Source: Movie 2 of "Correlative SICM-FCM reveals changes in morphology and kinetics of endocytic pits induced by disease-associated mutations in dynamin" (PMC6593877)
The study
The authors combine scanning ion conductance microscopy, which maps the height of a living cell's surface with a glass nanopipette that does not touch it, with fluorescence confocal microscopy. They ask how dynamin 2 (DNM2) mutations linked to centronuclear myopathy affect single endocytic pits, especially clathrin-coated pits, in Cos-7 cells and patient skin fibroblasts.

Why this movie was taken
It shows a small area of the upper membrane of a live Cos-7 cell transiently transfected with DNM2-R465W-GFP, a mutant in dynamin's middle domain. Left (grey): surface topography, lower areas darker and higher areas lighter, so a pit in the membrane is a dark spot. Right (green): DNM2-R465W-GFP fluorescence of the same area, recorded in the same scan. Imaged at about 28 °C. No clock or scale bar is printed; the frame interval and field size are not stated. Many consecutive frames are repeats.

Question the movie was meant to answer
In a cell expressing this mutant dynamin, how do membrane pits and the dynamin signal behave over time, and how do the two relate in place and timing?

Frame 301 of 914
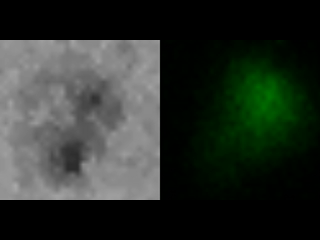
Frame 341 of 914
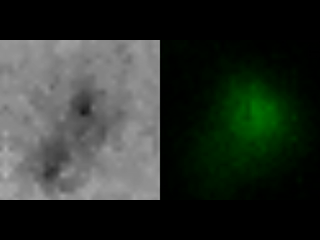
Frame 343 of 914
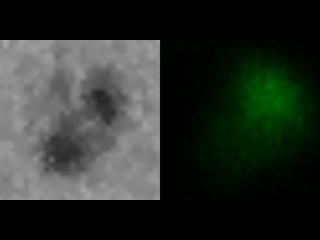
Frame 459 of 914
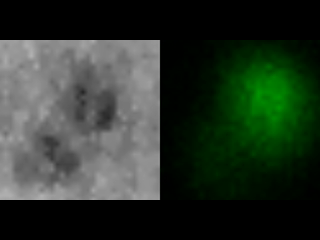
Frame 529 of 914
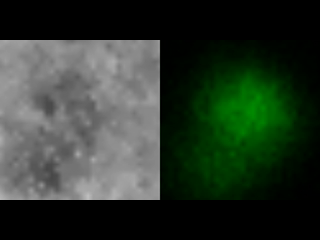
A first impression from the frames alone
The neighbour reverses its state: a deep pit with little mutant becomes a strong mutant accumulation with only shallow membrane dips. Seen: the neighbour is a deep pit with only haze at 301-343. It loses its compact opening by 647, and a second GFP accumulation is clear at 869-885 and as bright as the resident at 911. The direction and distance from the resident patch roughly match the early pit-to-pit spacing (for example at 165). Inference: a pit may open without much mutant and gain it as it flattens, so the resident, already mutant-rich at frame 1, could be a later stage of the same path. A different structure entering the view is possible.

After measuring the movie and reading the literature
Neighbouring pit site gains mutant dynamin in steps
In one cell making a disease-linked form of dynamin, a membrane pit opened with very little of the protein beside a bright patch, and over about an hour a second patch near that place became, in steps, as bright as the first, but the movie cannot show that it is the same structure or that the membrane flattening was related.

Three tests the idea needs cannot be run: following the site without losing it, labelling clathrin, and holding focus. A fourth, whether mutant is gained as the pit flattens, was run and came out against it. Everything rests on one site in one cell.

In this cell making R465W dynamin 2, two pits formed about 0.7 um apart. One lay under a bright dynamin patch from the start. The other opened with little. The reader proposed that the second reversed its state, flattening and filling with mutant.

The low start and high end are real. After alignment to the resident and subtraction of its halo, the neighbour carried 8% of the resident's signal at first, 15% at 301-345, 34-40% at 661-780, 83% at 886-905 and 95% at the end. A wider aperture agrees, and the excess points specifically toward the neighbour. It is not resident blur: at 429-451 the resident rose from 76 to 129 while the neighbour did not. It is not display scaling.

The path between is less clean. The signal rose in steps near frames 350, 455 and 673, without significant trends within epochs. The site then left the usable field from about 781 to 885; frame 869 is a re-centring, not an arrival. The brightening at 909 is partly refocus, since the resident narrowed with its summed signal unchanged. The fitted summed signal of the second spot is too erratic to confirm growth.

The flattening link fails. Depth at the site dropped from 46 to 6 grey levels between 521-600 and 721-780 while GFP barely moved, 34 to 37. In the last scans a trough 63-70 levels deep lies beside the second spot, and the resident's pit had also shifted from its GFP, so 'only shallow dips' cannot be claimed.

I give 45% to one site carrying more mutant later, 27% to another GFP body arriving, as mobile ones did at 141-223, and 23% to a focus change. That flattening drives the gain gets 7%. The resident was bright before its pit deepened, the opposite order.

The paper shows this movie in Fig 2D and describes widening and fusion, but says R465W signal is high from nucleation; it does not mention the second patch. It already reports pit before mutant for R522H, and one pit in sv3 agrees. Enlarged R465W clathrin structures are known in fixed cells. What is left is a single possible exception to a stated rule.

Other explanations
1. A different GFP body moved into or under the site (about 27%). For: mobile bodies enter from the lower left at 141-223, one very large at 209-215; rise is stepped, and the biggest unseen step falls in the gap; fitted spot wanders at 661-865. Against: a directional excess is there from the start.
2. Focus or tilt change reveals signal already present (about 23%). For: 909 looks like refocus; resident width tracks time at 0.93; steps in signal. Against: the wide-aperture ratio, less sensitive to focus, still rises 0.13 to 0.97; resident and neighbour move independently at 429-451. Unequal depth could still do it.
3. Resident blur only (about 3%): rejected by direction control and independence, though broadening may add some late.
4. Display rescaling (about 2%): rejected, noise/mean constant 0.06-0.07.
Cutting across these: pit/GFP registration shift explains part of the apparent flattening; the resident's own pit minimum walks from (-1,-4) to (-42,-23) relative to its GFP by 601-660.

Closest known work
Nearest opened: PMC6593877 (the source). Same two pits; reports widening, fusion and, for R522H, pit before mutant. Left as new: one R465W site with little GFP at first and a later second patch.
PMC3214065 (opened, keyword passages): R465W on enlarged clathrin structures in fixed COS-1 cells; no time course or height.
PMC2731173 (opened, keyword passages): dynamin2-EGFP recruited to pits and more to plaques, mostly just before uncoating; wild type, no topography.
PMC7584598 (opened, keyword passages): R465W simulations; mechanism only.
PMC5953504, PMC5511353, PMC5856840: abstracts only, not opened.

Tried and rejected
A smooth rise: I first read the increase as near-steady from a whole-movie correlation (0.81-0.87); within-epoch tests show plateaus and steps instead, although a line still fits 231-780 better than one single step (residual 1544 against 2110). Gain coupled to flattening: rejected. Display rescaling: rejected. Resident halo: rejected by directions and independence. GFP before pit at the neighbour: not testable, both present from frame 33 when the site is first readable. Summed second-spot signal before 869: unusable. Misregistration from window jumps: inconclusive.

